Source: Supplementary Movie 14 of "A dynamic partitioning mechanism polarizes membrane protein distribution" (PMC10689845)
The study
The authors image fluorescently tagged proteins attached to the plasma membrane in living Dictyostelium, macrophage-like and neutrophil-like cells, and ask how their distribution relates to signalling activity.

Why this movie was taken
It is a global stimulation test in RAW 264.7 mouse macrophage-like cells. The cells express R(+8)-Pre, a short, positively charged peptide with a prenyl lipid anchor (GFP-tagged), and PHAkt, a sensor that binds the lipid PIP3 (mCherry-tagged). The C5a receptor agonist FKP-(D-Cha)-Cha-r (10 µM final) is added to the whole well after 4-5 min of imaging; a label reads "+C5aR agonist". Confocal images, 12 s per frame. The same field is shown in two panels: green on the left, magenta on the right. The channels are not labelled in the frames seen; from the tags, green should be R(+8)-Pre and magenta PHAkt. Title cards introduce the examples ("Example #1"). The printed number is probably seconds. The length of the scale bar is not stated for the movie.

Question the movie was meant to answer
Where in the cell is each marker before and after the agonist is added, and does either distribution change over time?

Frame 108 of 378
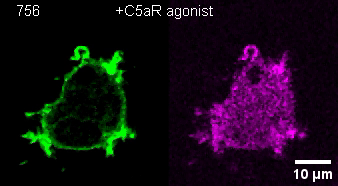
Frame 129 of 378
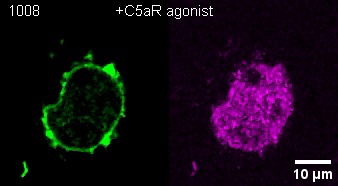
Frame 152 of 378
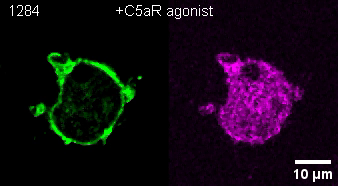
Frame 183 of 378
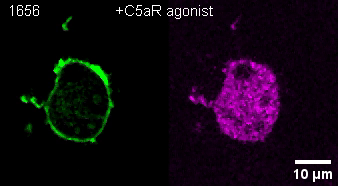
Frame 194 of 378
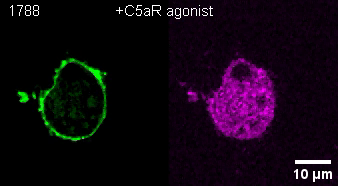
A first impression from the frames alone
R(+8)-Pre-rich plaques outlast the PIP3 signal near former ruffle sites in both cells. Seen: as PHAkt returns to the cytosol, compact R(+8)-Pre-rich knobs remain at the first cell's corners where ruffles had been (frames 119-141). A thick band on its far flank (frames 152-184) has no matching PHAkt band. In the second cell, the knob left by the main ruffle spreads into a band that lasts many minutes without PHAkt enrichment and later gives rise to a stalk (frames 302-313). Inference: collapsed ruffles may leave folded membrane reservoirs, or these places may be anionic-lipid-rich domains in a refractory, PIP3-poor state. The second reading would make the peptide's local pattern a lasting record of past activity.

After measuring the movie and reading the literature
Collapsed macrophage ruffles leave bright patches behind
In two stimulated macrophage-like cells, places where surface ruffles had pulled in stayed bright for a membrane-bound peptide for minutes after the signalling lipid PIP3 had faded, most simply because membrane is still bunched up there, although this cause was not tested.

The decisive test cannot be run: no neutral membrane marker, charge sensor or z-stack accompanies this movie. What follows separates what is seen from what is inferred.

Seen: after the C5a receptor agonist both cells throw out ruffles bright for the PIP3 sensor and for R(+8)-Pre. When the sensor returns to the cytosol, compact green knobs stay where ruffles had been. At three of three sites not already clearly bright beforehand, in two of two cells, green excess outlasts the sensor by 6-17 min. A fourth site was already bright before agonist, and a small second cycle shows a lag of under 2 min. Soon after ruffling, green positions match earlier ruffle positions (0.85 and 0.50, each at the test's minimum p of 0.03), but the match fades, and late in cell 1 the pattern resembles the pre-agonist one just as well. In cell 2 the match to PIP3 position itself is not significant.

Inferred: bunched-up membrane, about 70%. The knobs are 1.5-2.2 µm wide against 0.2-0.5 µm for ordinary rim, and in cell 1 corners the cytosolic sensor bulges into them. During signalling green and PIP3 are mostly high together, though in flat ventral waves of this cell type the peptide is low where PIP3 is high (Movie 7). Part of that association is only thickness: it is nearly as visible in resting cell 1, and it is not significant at 12-24 s in cell 1 or 200-600 s in cell 2. Display clipping and a single plane leave a tilted edge possible.

The more exciting readings fare worse. A PIP3-refractory charged domain should not be bright where PIP3 is bright, and a thick band without PIP3 enrichment was there before agonist; a smaller charge contribution is not excluded. If plaques were a record guiding later activity, new protrusions should start there; 42 onsets in two cells show no such preference (p 0.79 and 0.70), with good simulated power for a strong bias only. The stalk rising from cell 2's plaque is a single case.

The paper reports only that the peptide remains on the membrane. Supplementary Fig. 8i shows the knobs without comment, and 8j plots cytosolic intensity. The authors acknowledge folds as a confound in the review file. That folds and protrusions imitate enriched domains is established (PMC6679585), and macrophage ruffles that lose AktPH and recede were described (PMC8355319). What is left is the timing, from three sites in two chosen cells: a useful caution, and a modest finding.

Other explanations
1) Tilted or spread margin cut obliquely in one plane, without true folds: about 15%. For: single plane, smooth flank bands. Against: discrete knobs continuous with ruffles. Not separable here.
2) Anionic-lipid-rich, PIP3-refractory domain as main cause: about 9%. For: the peptide is charge-sensitive and is low where PIP3 is high in ventral waves of this cell type (Movie 7). Against: green and PIP3 high together during signalling (with the partial-volume caveat); a PIP3 rise at a bright site at 1248 s; thickness; a similar band before agonist. A charge contribution on top of folding is not excluded.
3) Endosomes or macropinosomes just under the membrane: about 4%; the cell 1 vacuole is not lined by bright green.
4) Bleaching, repeated frames, misregistration: about 2%.
Separate add-on claim, lasting record that seeds later ruffles: about 5%. The test came out against it: green before onset at new protrusion sites 1.06 v 1.15 at random angles (22 events, cell 1, p 0.79) and 1.05 v 1.11 (20 events, cell 2, p 0.70); late-only 11 and 15 events, p 0.47 and 0.83. Simulated power to detect half of events starting at the brightest fifth is 75-95%; a weaker bias would be missed. The cell 2 stalk is one case.

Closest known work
Nearest opened: PMC6679585: apparent PIP2/membrane-protein microdomains in C. elegans zygotes are filopodia; local membrane amount quantitatively accounts for the brightness, and the authors warn the same holds for ruffles and folds. Same logic; differs in cell type, has the membrane control missing here, and does not follow ruffle collapse.
PMC8355319 (opened, passages): lattice light-sheet of macrophage ruffles with a lipid-anchored membrane probe and AktPH; some ruffles lose AktPH and recede into the cell. Same process; the passages read do not time surplus membrane at the spot afterwards.
PMC11006906 (opened, passages): RAB10 tubular membrane reservoirs feed Salmonella ruffles; a different, inward reservoir.
PMC11217499 (abstract only): topography creates false protein clusters. PMC5575107 (abstract only): neutrophil surface wrinkles as reservoir.
The authors' earlier surface-charge paper was not found.
Left as new: only the timing, a 6-17 min lag at three sites in two cells.

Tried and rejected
Pre-agonist green bands as predictors of the first PIP3 response: not supported (cell 1 0.34-0.36, p about 0.25-0.28; cell 2 -0.26), so the striking first PIP3 band on cell 1's thick flank (frames 46-48) does not generalise. Plaques as preferred sites of new protrusions: not found. Second cycle in cell 1 as a full repeat: green peaks 300 s after PIP3, but the end-to-end lag is only 96 s. Movie 12: PHCrac slightly higher at the green knobs in all 12 frames measured (1.04-1.19), which does not separate membrane amount from cytosol. Movie 13's cAR1 ring looks smoother than Movie 12's R(+8)-Pre ring, which if anything favours something peptide-specific, but cell, scale and resolution differ, so it is no control.

